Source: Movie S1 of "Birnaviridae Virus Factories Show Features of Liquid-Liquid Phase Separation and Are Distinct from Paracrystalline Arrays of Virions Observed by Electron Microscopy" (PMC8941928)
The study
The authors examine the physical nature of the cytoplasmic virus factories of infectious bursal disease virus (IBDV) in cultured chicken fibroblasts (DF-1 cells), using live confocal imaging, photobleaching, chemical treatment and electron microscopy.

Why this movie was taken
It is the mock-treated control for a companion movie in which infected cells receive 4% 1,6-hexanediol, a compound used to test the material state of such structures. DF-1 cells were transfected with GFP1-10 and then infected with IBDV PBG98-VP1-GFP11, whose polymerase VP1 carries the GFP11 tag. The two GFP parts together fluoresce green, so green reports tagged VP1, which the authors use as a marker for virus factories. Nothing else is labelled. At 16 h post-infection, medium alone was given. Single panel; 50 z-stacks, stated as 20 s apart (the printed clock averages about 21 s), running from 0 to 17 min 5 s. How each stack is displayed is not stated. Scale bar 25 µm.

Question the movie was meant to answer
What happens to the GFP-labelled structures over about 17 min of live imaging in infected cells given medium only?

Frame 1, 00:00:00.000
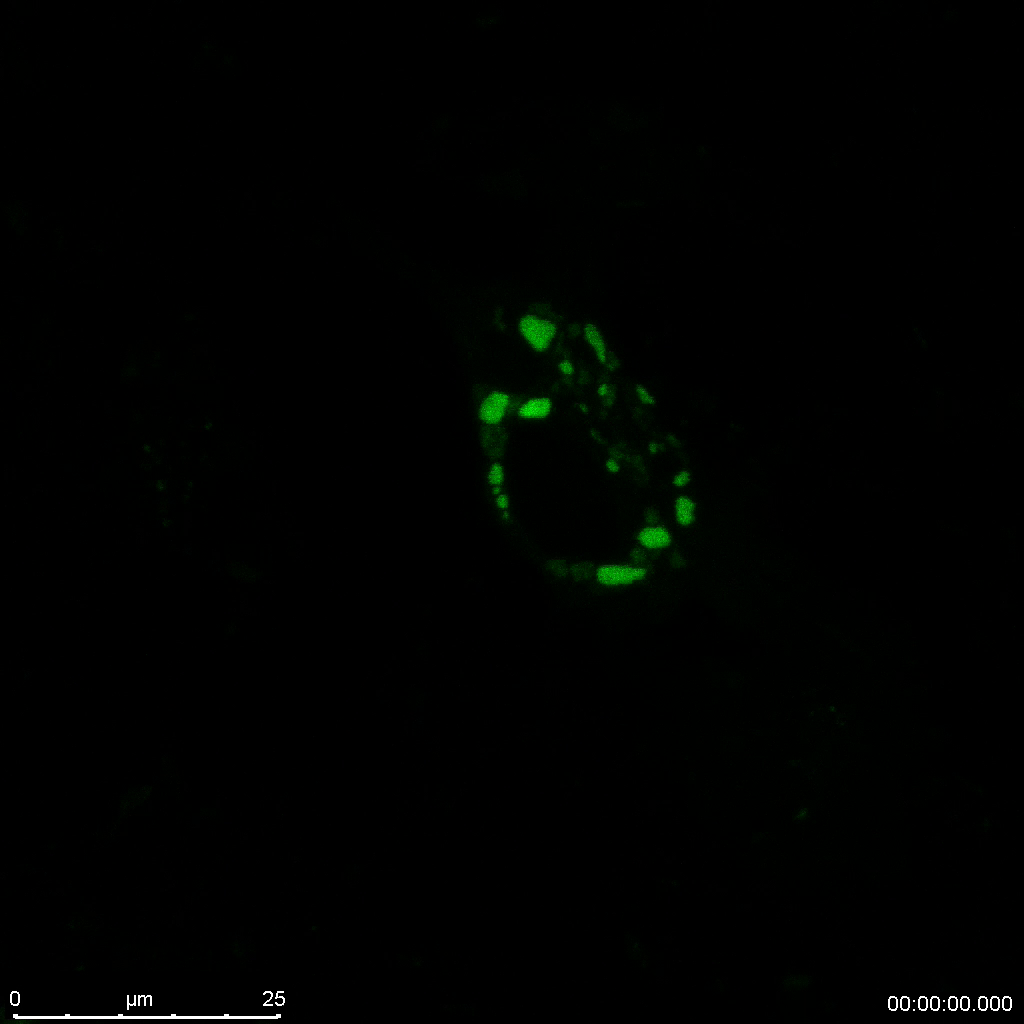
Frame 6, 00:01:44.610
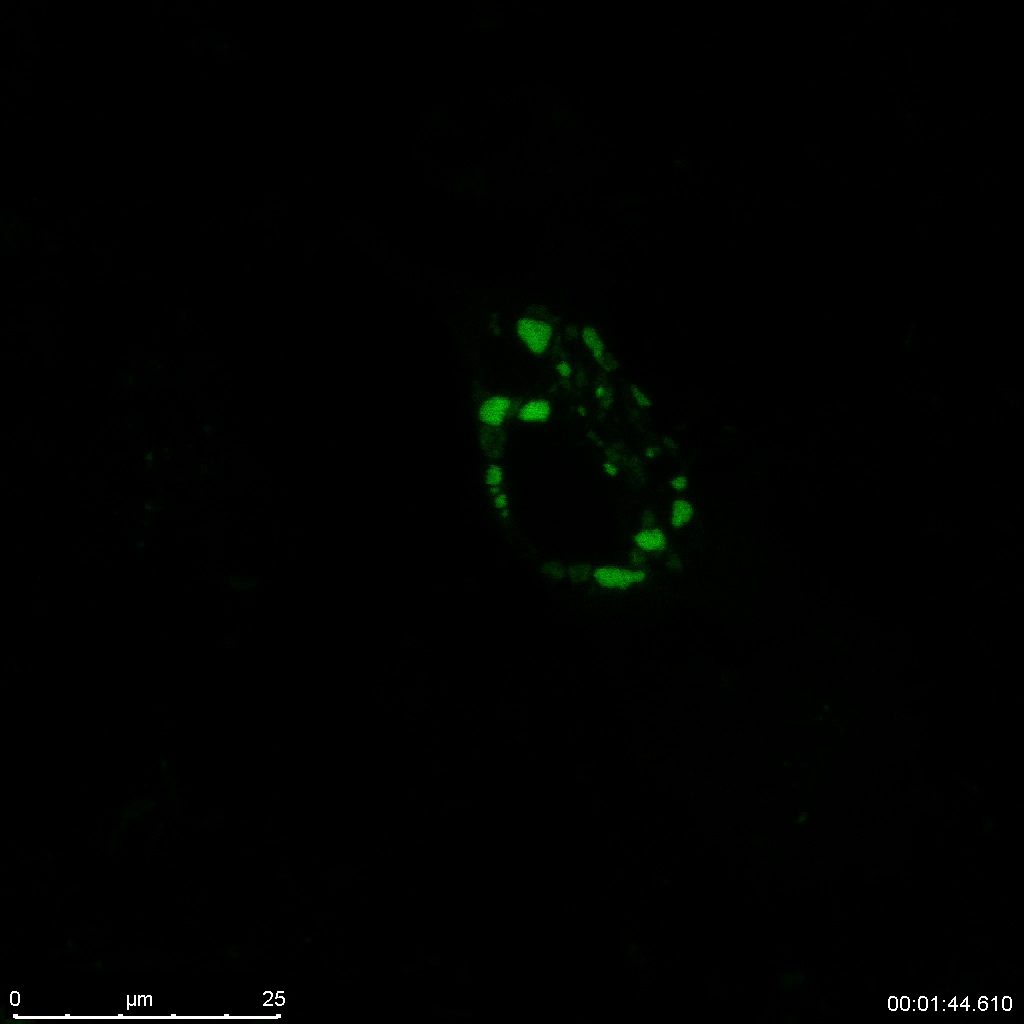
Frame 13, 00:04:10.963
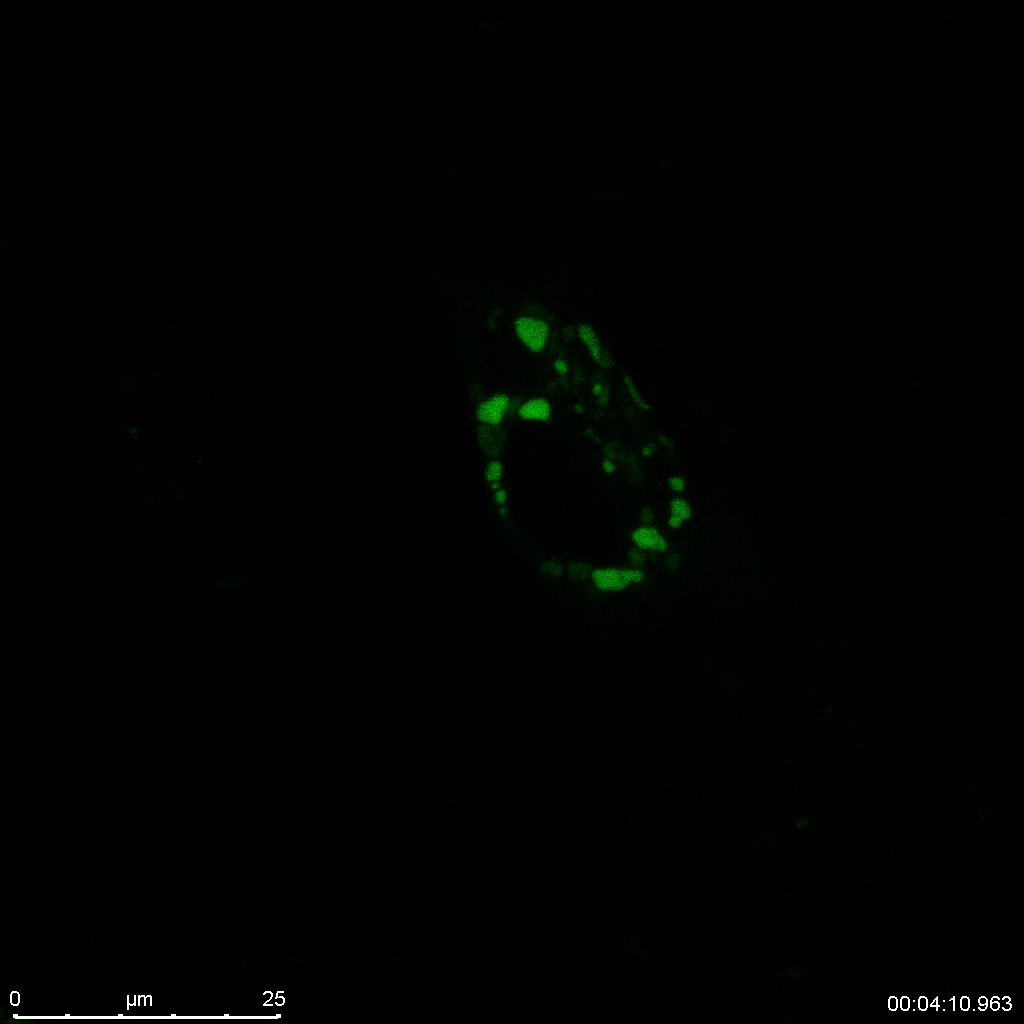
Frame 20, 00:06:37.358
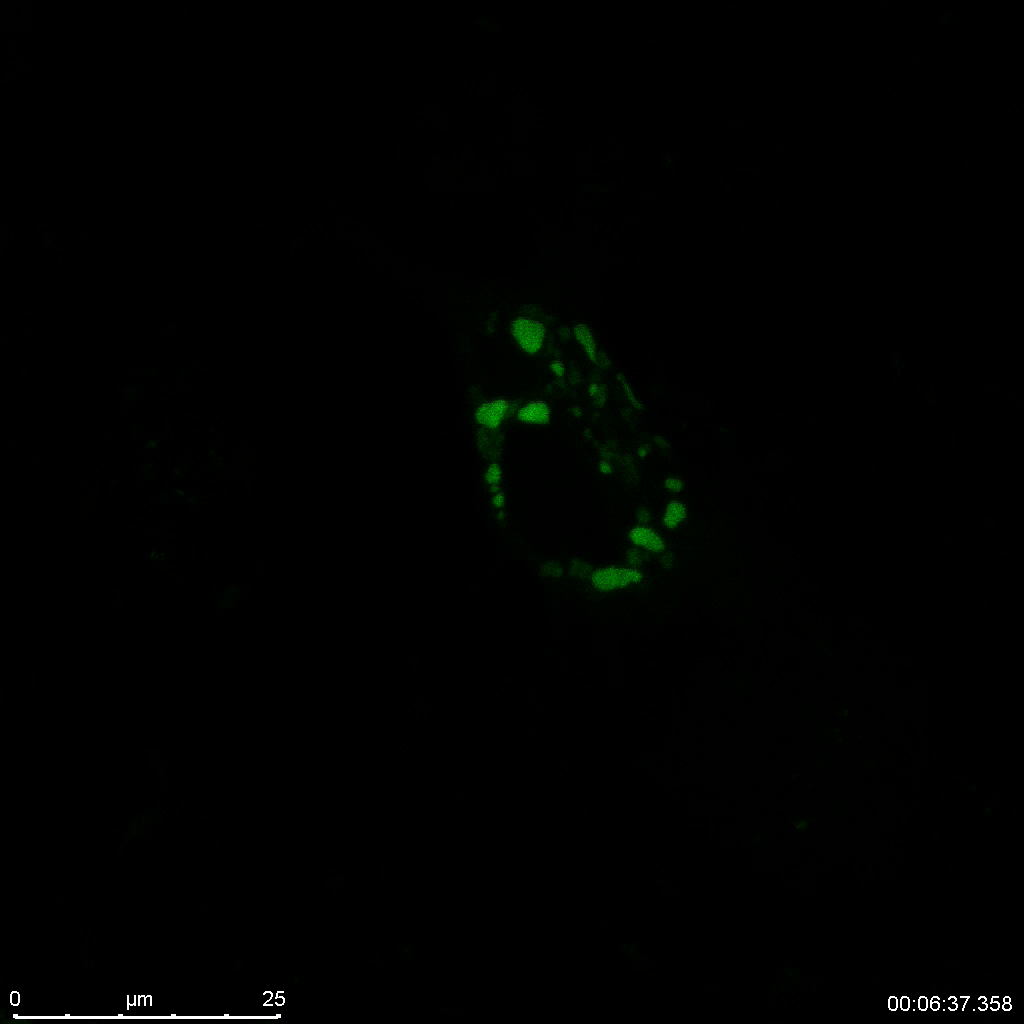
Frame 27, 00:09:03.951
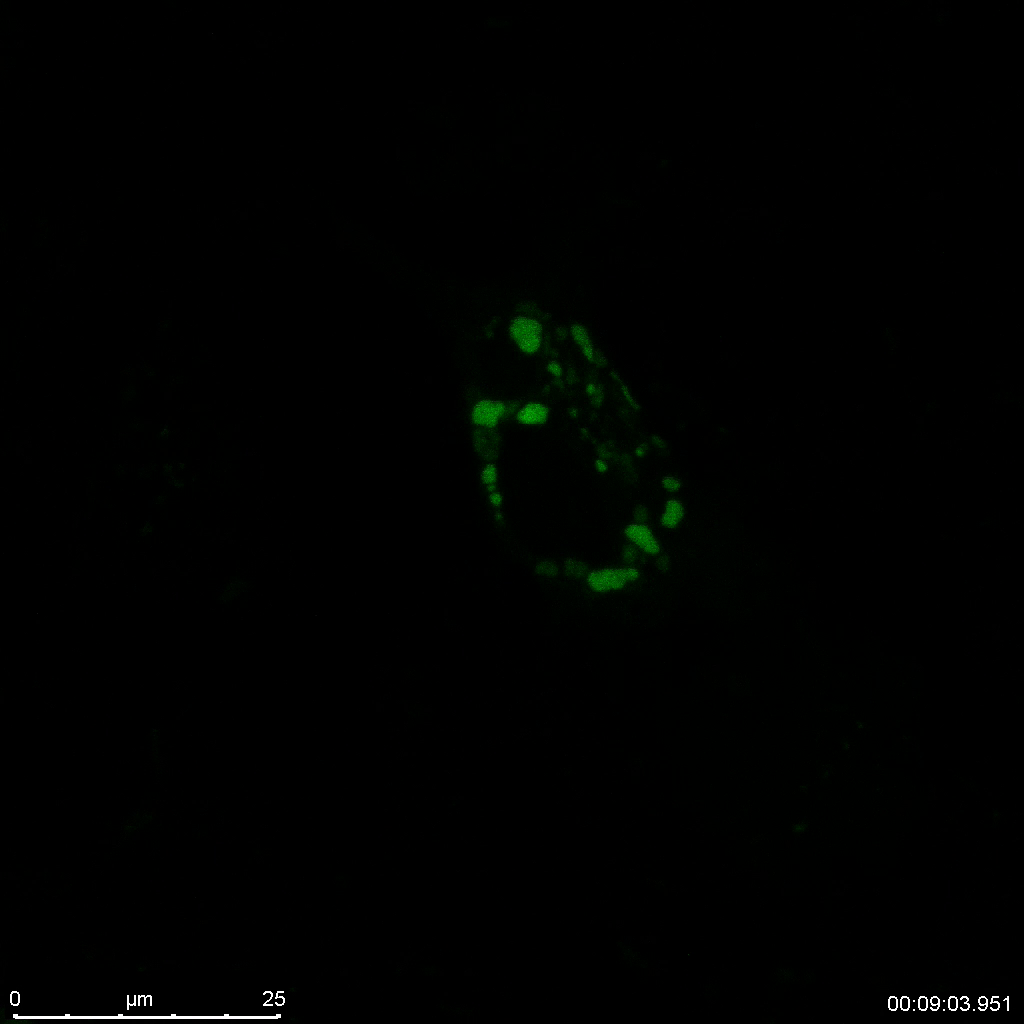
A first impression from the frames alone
A rod is drawn into a thread, beads, and probably breaks into two pieces. Seen in frames: a stubby rod becomes a thin curved thread over the first minutes, and its strand then dims behind a brighter bead. From about frame 31 a bead and a rod sit in line with a gap. Established knowledge: stretched liquid strands can thin, bead and pinch. Inference: this is probably fission of a small factory under external tension. The thread lasts several minutes without rounding, which suggests high viscosity, confinement, or attachment to a filament or membrane. It is the only probable division in the movie. A bridge below the resolution limit, or uneven tilt, cannot be excluded.

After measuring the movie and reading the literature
Small virus factory stretches and may split
In one infected chicken cell, one small virus factory about 2 micrometres long was drawn out over a few minutes into a thread about 4 micrometres long, with little change in its total fluorescence, and then showed a deep gap between a small bead and a rod; whether the two parts truly separated could not be tested.

What cannot be tested on this file comes first: whether the two pieces still exchange material, whether an unresolved bridge remains, and what pulls. The gap also partly refills late on, which counts against lasting separation.

What is seen is one event, in 1 of about 26 bodies in this cell. Near the upper right cell edge, a stubby rod about 2.1 µm long lengthens, jumps to 3.2 µm in one 21-second step at frame 8, and reaches about 4 µm by frames 16-18, becoming thinner and about 40% dimmer. Its total fluorescence, corrected for fading and for haze beside it, stays at 0.96-1.00 to frame 29 and then falls to 0.86 by the end. Six other bodies hold steady at the frame-8 step and finish at 0.87-1.09. This is what one body being drawn out should look like. Tilting into the plane fits less well but is not closed, because the display mode is unknown.

The upper end then becomes a bead and the strand behind it fades. The valley drops from 58% of peak in frame 29 to 29% in frame 30 and stays at 17-40% in all 21 remaining frames. The same test on the unbroken rod never falls below 68%. In frames 33-36 the gap is no brighter than the cytoplasm on its left; in 41-47 it rises above both flanks. The bead holds about a quarter of the signal, and the centres move from about 2.3 to 2.7 µm apart. The bead's position was empty early, so these are not two bodies from the start.

The observation is confirmed; fission under tension is partly supported. Stretching is likely, brief separation more likely than not, lasting separation roughly even. Pulling and attachment are inferred. High viscosity is not supported, since bleached factories recover within about a minute. That this is the movie's only division is not established.

In the second cell, none of 23 frames shows a thin body. That movie involves hexanediol at an unknown time, so it is a weak control.

The source paper does not discuss the event. Fig 3B prints this cell across it, unmarked, and the legends add nothing. Figs 1, 2 and 7 cannot test it. The same group reported fission of these factories at 22-25 h and none at 16-18 h with four-minute sampling, and their review states that factories divide. What remains new is one timed example with a thread stage. Raw stacks with cytoskeleton and endosome markers, and bleaching one piece, would settle it.

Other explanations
1. A bridge below the resolution persists (one dumbbell): about 35%, not excluded. For: gap refills above both flanks in frames 41-47. Against: at or below the left flank in 33-36.
2. Part of the strand leaves the plane and makes a false gap: about 15-20%. For: display mode unknown; 9-14% of signal missing after frame 30 by the flank measure, although other bodies also end at 0.87-1.09. Against: the loss is small, and the gap lasts 21 frames.
3. A tilted rod lying down into the plane: about 15%. For: longer and dimmer with time, sudden step at frame 8, modest signal rise by one measure. Against: flank-corrected signal is flat to frame 18, the start body is wider, and tilt alone does not give a new gap. A sum display would conserve signal on tilting, so this is not closed.
4. Membrane tubule coated by VP1 that divides: about 10-15%. VP3 binds endosomal membranes; no membrane marker here.
5. Two bodies from the start: under 5%. The later bead position is empty early (4.9 in frames 9-12; montage).
6. Fading, compression or display artefact: under 3%.

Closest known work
Nearest: PMC7307154 (opened), same group, virus, cells and label. One smaller focus split from a larger one at 22-25 h (fission event in its Fig 5B by the legend; figure and movies not seen); one fission with cytochalasin D; none noted at 16-18 h, sampled every 4 min. Same: apparent fission of IBDV factories. Left as new: one timed example about 16 h with a thread and bead stage; no thread described in the passages read.
PMC10218678 (opened): review, IBDV factories undergo fission and fusion; edges colocalize with microtubules and actin.
PMC6456594 (opened): influenza inclusions deform and show fission and fusion, greatly reduced by nocodazole; they regain a round shape, unlike here.
PMC12893007 (opened): IBDV VP3 puncta move and fuse; no fission in passages read.
PMC6083906 (opened): reovirus; no fission in passages read.
PMC5498545 (not opened, abstract): rabies factories, round, fuse.

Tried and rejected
A fixed box lost the bead after frame 17 and falsely halved the signal. A second measure merged the neighbouring factory into the length. Both were replaced by a line profile cut at the neighbour, then by a version subtracting the haze on both sides, which removed the apparent signal rise and showed a 9-14% late loss. First crop missed the object. 'Only division in the movie' is not established: the bottom factory gives two parts at half peak in frames 43 and 45 only, and the notch depends on threshold. The shape filter also flags three other small bodies in a few frames (6 of 42 hits); they are about 2 µm long and were not seen to split. Searches for stretched condensates and thread pinch-off found no matching live case.

